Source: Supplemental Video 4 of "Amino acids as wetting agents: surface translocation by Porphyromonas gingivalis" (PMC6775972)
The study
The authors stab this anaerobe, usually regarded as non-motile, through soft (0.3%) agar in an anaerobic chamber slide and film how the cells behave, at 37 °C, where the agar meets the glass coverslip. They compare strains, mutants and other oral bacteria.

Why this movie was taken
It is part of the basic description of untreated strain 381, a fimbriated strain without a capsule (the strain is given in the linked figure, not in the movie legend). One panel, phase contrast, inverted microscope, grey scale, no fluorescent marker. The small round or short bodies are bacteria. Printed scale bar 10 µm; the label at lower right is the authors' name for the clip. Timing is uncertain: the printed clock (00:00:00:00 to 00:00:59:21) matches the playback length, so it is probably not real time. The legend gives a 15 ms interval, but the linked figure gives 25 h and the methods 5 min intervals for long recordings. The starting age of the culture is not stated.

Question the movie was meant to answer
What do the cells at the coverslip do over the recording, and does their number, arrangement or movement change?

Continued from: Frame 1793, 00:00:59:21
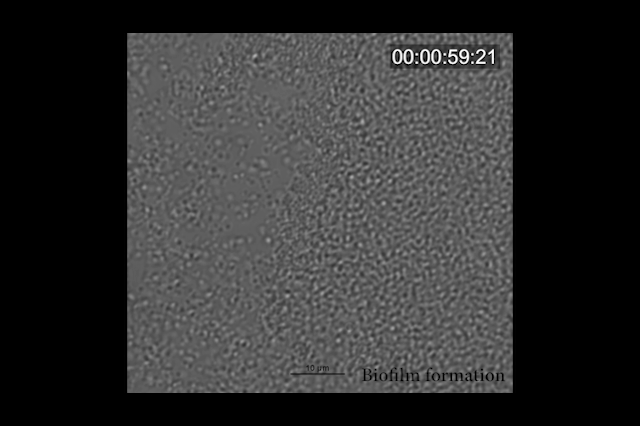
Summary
*P. gingivalis* forms a community with a firmly held rim, a fluid interior and a restless fringe. At 00:00 a crowded layer with a ragged margin already occupied part of the glass, with gaps behind the margin and scattered cells beyond it. Through 02:03 the cells along the steep edge kept their places, while nearly all cells deeper in, and most outside, changed position at every exposure. One outlying row was an exception: it stayed tethered at one spot until about 10:00, swinging as others passed. Between 02:03 and about 21:09 the interior filled by about a third, then turned over at near-full coverage. At 21:18 the recording was probably restarted and refocused, so unrecorded time may lie there. The steep edge stayed within about 2 µm throughout, and the indentation at its foot filled by 45:27 and stayed filled. Later gains were mostly outside, where loose cells roughly doubled over the clip. Division, settling and sideways movement could all supply cells. Retention is probably better beside neighbours, perhaps through fimbriae.

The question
The movie answers this partly. Number: cells at the glass increase, first behind the margin (00:00 to about 17:06, then level) and later beyond it (38:12 to 59:21). The counts are approximate, because crowded cells merge and late contrast differs. Arrangement: a gappy layer becomes nearly continuous while the steep edge barely advances (00:00, 30:27, 59:21). Movement: it becomes more restrained behind the margin. The band in which most cells keep their places between exposures deepens from about 10 to 15–17 µm, while cells deeper in and outside still rearrange. The clip holds only 200 exposures; at 15 ms they would span 3 s, too short for diffusion to scramble neighbours, while 25 h would mean about 7.5 min each. No path or speed can therefore be measured. In the study's control clips, beads stayed put to within about 0.1 µm, and antibiotic-treated cells and three other species kept their arrangement. That makes passive motion less likely, but those clips are short, their real intervals are equally uncertain and those objects may have been stuck.

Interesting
1. A row of cells about 3 µm long, well outside the margin, kept one spot through more than 30 exposures while bending and swinging (00:00 to about 10:00). It may be held by one cell or one pole, with the rest free. Persistence: quite sure; tether: likely; cause: a guess. Test with *fimA* and *mfa1* mutants at a known fast frame rate.

2. The steep edge's rim, finer in texture than the interior, keeps its cell pattern over dozens of exposures, and holding spreads inward from it. It could be an adherent or overlapping band that anchors the community. Holding: quite sure; function: a guess. Test with confocal stacks and by cutting the rim away.

3. Deep in the layer, neighbours keep changing even at near-full coverage, so crowding alone does not lock cells. This could keep cells mixing and exchanging with the fluid above. Turnover: quite sure; mechanism: unknown. Test by tracking sparse labelled cells in live and killed layers, with beads mixed in.

